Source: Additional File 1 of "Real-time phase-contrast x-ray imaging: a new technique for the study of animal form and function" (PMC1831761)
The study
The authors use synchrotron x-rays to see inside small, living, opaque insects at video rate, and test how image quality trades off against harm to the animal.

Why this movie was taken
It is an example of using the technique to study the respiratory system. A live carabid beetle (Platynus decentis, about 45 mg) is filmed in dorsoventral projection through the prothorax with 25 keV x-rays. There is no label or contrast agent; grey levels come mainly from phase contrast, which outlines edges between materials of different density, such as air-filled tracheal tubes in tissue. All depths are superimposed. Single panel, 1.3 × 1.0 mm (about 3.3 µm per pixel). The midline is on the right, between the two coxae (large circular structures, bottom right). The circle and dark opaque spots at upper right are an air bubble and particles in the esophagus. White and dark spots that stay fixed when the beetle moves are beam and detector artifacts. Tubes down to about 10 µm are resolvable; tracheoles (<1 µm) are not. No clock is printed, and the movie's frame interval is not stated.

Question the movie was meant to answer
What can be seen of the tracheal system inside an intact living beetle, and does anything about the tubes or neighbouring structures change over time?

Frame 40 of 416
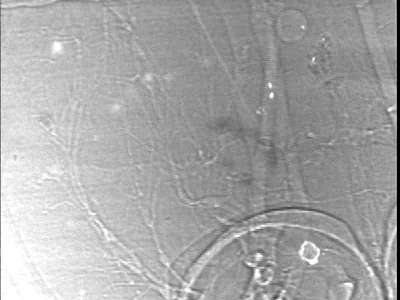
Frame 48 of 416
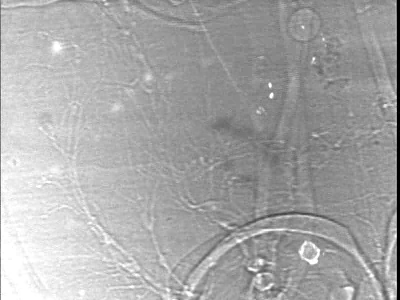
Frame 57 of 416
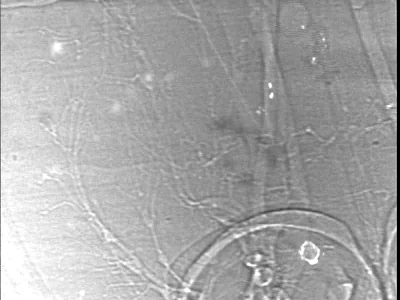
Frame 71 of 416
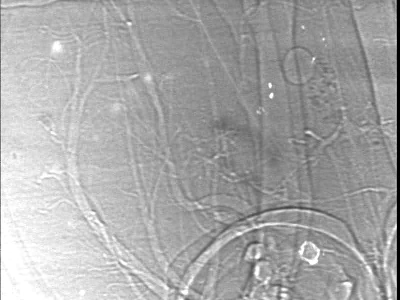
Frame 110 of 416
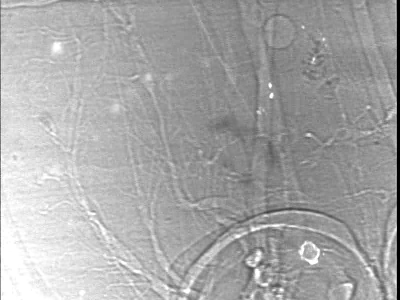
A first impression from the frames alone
Six reversible, near-simultaneous squeezes flatten most of the large prothoracic tracheae. Seen: tubes open at frames 12, 95, 143, 202, 285 and 356 are thin, broken or faint at 40, 110, 159, 214, 308 and 391, then return along the same paths (71, 131, 178, 226, 333, 403). The coxal rim and fixed detector marks stay sharp, so defocus or whole-body movement is unlikely. Established: some beetles compress tracheae rhythmically, adding bulk flow to diffusion. Inference: one muscle-driven rise in hemolymph pressure flattens the tubes and elastic walls reopen them. The background does not mention this behaviour for this animal.

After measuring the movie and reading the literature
Beetle's breathing tubes flatten and refill six times
Inside one live ground beetle, the large air tubes in the front of the thorax lose their air-filled look together and refill six times in this clip (one of the six only partly), which is the breathing movement the authors filmed, described and printed as stills.

What could not be tested comes first: pressure, muscle activity and gas flow were not recorded, a single projection gives no volume, and neither of the paper's other movies can serve as a repeat. The claim kept is therefore about one beetle in one movie.

A beetle breathes through air-filled tubes. In this clip the large tubes of the prothorax lose their bright, air-filled look and regain it along the same paths. The first reader listed six such squeezes, and all six are there, in all five tube regions with a usable trace. At their lowest the tubes match only 10-52% of their open appearance. The fourth squeeze, near frame 214, is the shallowest everywhere and should be called partial. The regions close within 1.7-2.6 frames of each other in five of six events, and reopen within 1.0-2.1 frames in all six. Spacing is uneven, 41 to 91 frames. The open lateral trunk is a single band; collapsed, it becomes two thin lines, clearly in four of six events and weakly in two. That suggests flattening, but it is an inference from a projection.

Some measurements speak against a simple reading. The animal moves during each event: the coxal rim shifts by up to about 7 pixels, and its own match dips to 0.72-0.82 in step with the tubes (r=0.86-0.90). The fixed bright marks that the first reader used as a focus check belong to the detector. So I blurred open frames artificially: blur strong enough to hide the tubes hides the rim just as much, whereas in the real events the rim keeps 0.75-0.83 and fine side branches 0.69-0.93 of their signal while the large tubes fall much further. Blur is excluded as the cause. Tracking also removes two apparent extra closures, at 226 and 369; a dip near 182 stays ambiguous.

Near-simultaneous collapse of separated tubes, with material in the esophagus shifting at the same time, fits a common rise in internal pressure. Other beetle work records such pulses. Here it remains an inference, and local muscle action is not excluded.

None of this is new. The file's own title is 'Rhythmic compressive movements in the tracheal system in the carabid beetle Platynus decentis', its caption describes collapse and reinflation in most tubes, and Fig. 1c,d shows both states from this recording, with 1.0 s for a cycle. The paper credits earlier work with the discovery. Only the counts and timings are added here.

Verdict: a correct observation of the clip's stated subject.

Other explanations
Defocus or motion blur: ~1%. For: rim dips to 0.72-0.82 in each event. Against: simulated blur hits the rim as hard as the tubes, the real events do not, and fine side branches stay at 0.69-0.93. 
Body displacement: ~1% as sole cause. For: up to 7-9 px shifts and rim correlation r=0.86-0.90. Against: all six survive shift-tolerant matching; 226 and 369, which are pure displacement, do not. 
Tilt without volume loss: ~2%. For: the prothorax moves, and one projection gives no volume. Against: separated tubes of different direction change together; fine branches persist in place. 
Local muscle or gut pressing on the tubes rather than a general pressure rise (a rival to mechanism only): ~20%; not tested. 
X-ray injury response: not tested; the paper reports minutes of imaging without major harm at its recommended setting.

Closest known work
PMC1831761 (opened): same movie, same animal, same event; it lacks a count, depths and timing. 
PMC6465363 (passages opened): beetle hemolymph pressure pulses of 0.54-4.62 kPa; defines rhythmic tracheal compression and discusses gut shift and thoracic tracheal compression; does not image tubes collapsing. 
PMC5007674 (passages opened): bell cricket air sac compresses rhythmically in 4D x-ray, while thoracic tracheae change only slightly, unlike here. 
Not opened (not returned by searches; known from the PMC5007674 reference list): Westneat et al. 2003 Science; Socha et al. 2008 J Exp Biol, 'Correlated patterns of tracheal compression and convective gas exchange in a carabid beetle'. 
Left as new: only the numbers for this clip.

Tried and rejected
Fixed-position index: false closures during body shifts, replaced by tracking. Order of collapse along the tree: closing times spread 1.7-2.6 frames in 5 of 6 events with no consistent order; one inner tube tends to reopen about a frame early, too small to claim. Midline lead: unreliable template. Squeezes at 226 and 369: motion artefacts. Dip at 182: confounded, not counted. Fixed bright marks as a focus control: invalid, replaced by rim, side branches and a blur simulation. Literature searches returned no open carabid compression paper.

